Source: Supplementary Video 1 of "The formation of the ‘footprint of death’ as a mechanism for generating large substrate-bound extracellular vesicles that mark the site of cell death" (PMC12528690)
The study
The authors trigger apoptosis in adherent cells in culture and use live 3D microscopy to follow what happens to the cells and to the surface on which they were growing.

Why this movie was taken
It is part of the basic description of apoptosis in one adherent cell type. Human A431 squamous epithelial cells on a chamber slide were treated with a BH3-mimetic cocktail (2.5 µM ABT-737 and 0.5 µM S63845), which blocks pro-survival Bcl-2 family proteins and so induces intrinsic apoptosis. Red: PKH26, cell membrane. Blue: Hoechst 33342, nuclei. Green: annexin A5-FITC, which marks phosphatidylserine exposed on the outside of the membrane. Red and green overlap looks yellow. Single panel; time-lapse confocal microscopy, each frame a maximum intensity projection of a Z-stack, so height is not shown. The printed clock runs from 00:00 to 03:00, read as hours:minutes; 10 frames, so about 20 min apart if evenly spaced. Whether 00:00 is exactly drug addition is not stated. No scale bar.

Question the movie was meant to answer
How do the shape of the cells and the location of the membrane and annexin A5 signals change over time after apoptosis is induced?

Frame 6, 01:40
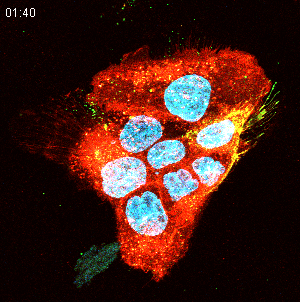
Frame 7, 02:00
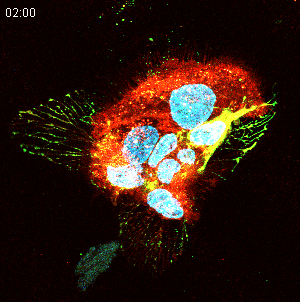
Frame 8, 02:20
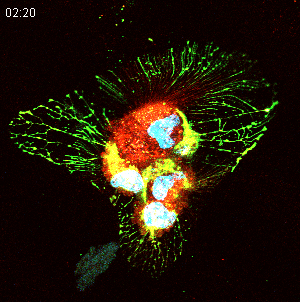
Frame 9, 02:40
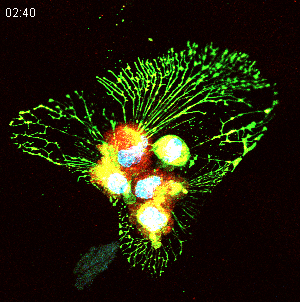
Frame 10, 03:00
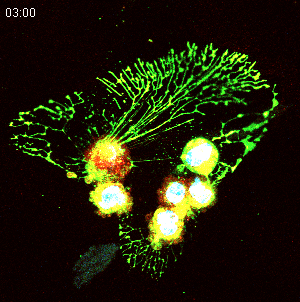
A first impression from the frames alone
Phosphatidylserine is exposed on outer fibre membrane first and advances inward, with the parent body last. Seen: at 02:00 the upper cell's new marginal fibres carry PKH26 with little annexin. At 02:20 their outer parts bind annexin strongly, while the near parts carry PKH26 only and the body is mostly negative. At 02:40 annexin reaches almost to the body, and at 03:00 part of the body is still annexin-poor. Known: the usual picture is cell-wide scrambling after caspase activation. Inference: thin distal membrane may lose ATP-dependent flippase activity, concentrate scramblase, or be strained or ruptured by stretch. The upper cell shows the order clearly. The left-hand strands fit it, going from nearly annexin-free at 01:40 to positive by 02:20 while their body lagged.

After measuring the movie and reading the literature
Dying cell's footprint can flag death before body
In one clearly measured dying cell, the thin membrane strands it left behind showed the "eat-me" lipid phosphatidylserine from their outer parts first and most of the cell body showed it later, but a neighbouring cell showed both together.

As the upper cell of this apoptotic A431 island pulls back, it leaves a fan of membrane fibres. The first reader said annexin A5 marks the outer fibres first, moves inward and reaches the body last. For this cell the pixels agree. On PKH26 ridges, the A5/PKH26 ratio at 02:00 is at bleed level. At 02:20 it rises from 0.14 beside the body to about 4 at 50-58 px while PKH26 stays level; at 02:40 the whole fan is positive. The body is still at bleed level at 02:20, although neighbouring bodies are bright.

The counts are small. A clear gradient appears in one of four fans; two have only a low zone beside the body and one was not profiled. Of three bodies measured, one lags clearly, one partly, and the right one becomes positive in the same frame as its fibres. This describes some cells, not apoptosis in general.

Outside the movie, Supplementary Fig 1b shows one more A431 cell, in a basal plane, with a bright outer fan at 100 min over a dim inner fan and body, and a bright body at 180 min. The one faster movie, of one MEF, is mixed. The rim reaches 25% about 12 frames after the strands, but rim and strands share their 10% onset, half-maxima nearly meet, and strands at all distances start together. Inward travel therefore failed the only faster test available, in another cell type.

Other results also count against a simple front. At 02:40 the upper fan's ratio is still higher at its outer end, so some of the gradient may be lasting composition. The left fan is flat at 02:00 beyond 18 px and not higher outward at 02:20. Unmixed A5 on the upper body does not fall off from the fibre side at 02:40 or 03:00, with neighbours overlapping; a cap at the fibre roots is seen only by eye. Fibre age is the main rival: three matched-distance bins show no age effect and two favour one.

The cause is untested. Rupture is disfavoured because GFP stays in the footprint at one late time. Flippase loss, scramblase enrichment and strain remain guesses. A5-positive spikes beside A5-negative bodies at 00:00 may mean thin fibres can expose PS without overt apoptosis, or may be residue.

The source figures show the order once without comment; most supplementary figures were not opened because the calls ran out. PS exposure spreading along injured axons is known. What is left is a measured profile in one fan: a modest new case of a known kind.

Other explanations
1. Fibre age: outer membrane was uncovered first and needs time. For: left low zone at 02:00 (<18 px) roughly matches the last retraction step; two of five matched bins favour age. Against: three matched bins are about equal. Not excluded. About 0.3.

2. Cell-wide scrambling seen first on fibres (probe access, contrast). For: right cell together; Video 2 rim and strands share 10% onset. Against: upper body's free surface faces the medium yet is A5-low; ratio is scaled to PKH26; basal plane dim in Supp Fig 1b. About 0.15.

3. Lasting composition difference (outer fibres poorer in PKH26 or richer in A5 sites). For: 02:40 ratios. Against: inner bins at bleed level at 02:20 then 2.4-2.5. Contributes; about 0.1 as main cause.

4. Rupture. Against: free GFP kept in A5+ footprint at 155 min; brief or local leaks not excluded. About 0.05.

5. Apoptosis-independent loss of asymmetry in any retraction fibre. For: 00:00 spikes, G/R 1.2-1.6, beside A5-negative bodies. Against as full cause: first fibres left by the left (01:40) and upper (02:00) cells are A5-negative. Dead-cell residue also possible.

6. Display bleed or haze. Against: local subtraction, level red, about 14-fold green rise. Below 0.03.

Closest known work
Nearest: PMC12528690 (source, opened): Supp Fig 1b shows fibre before body in one A431 cell, not stated or measured in the passages read. Left as new: only a measured profile along one fan, and a counter-case cell.
PMC8448818 (opened, keyword passages): cites the authors' finding that PS externalisation spreads along an injured axon both ways from the injury. Same: local, spreading exposure on a thin process. Different: injured axon, not an apoptotic retraction fibre.
PMC4490561 (opened, keyword passages): beaded apoptopodia give A5+ bodies; no spatial order in the passages read.
PMC6214901, PMC10350823, PMC2653547: abstracts only (axonal PS exposure uncoupled from degeneration; Xkr8 in axon pruning; voltage alters annexin binding).
The searches were limited; a missed paper is possible.

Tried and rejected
Raw sector averages: mix fibre density and haze; replaced by ridge ratios. Fixed wait after uncovering: weakened by three matched bins, favoured by two. Inward wave in Video 2: not found. Video 2 body core: unusable, early rise and fall. Inward spread across the body by quadrant: not shown at 02:40 or 03:00. 'Unique to apoptosis': A5+ spikes at 00:00. Right-fan profile: output cut off, not used.

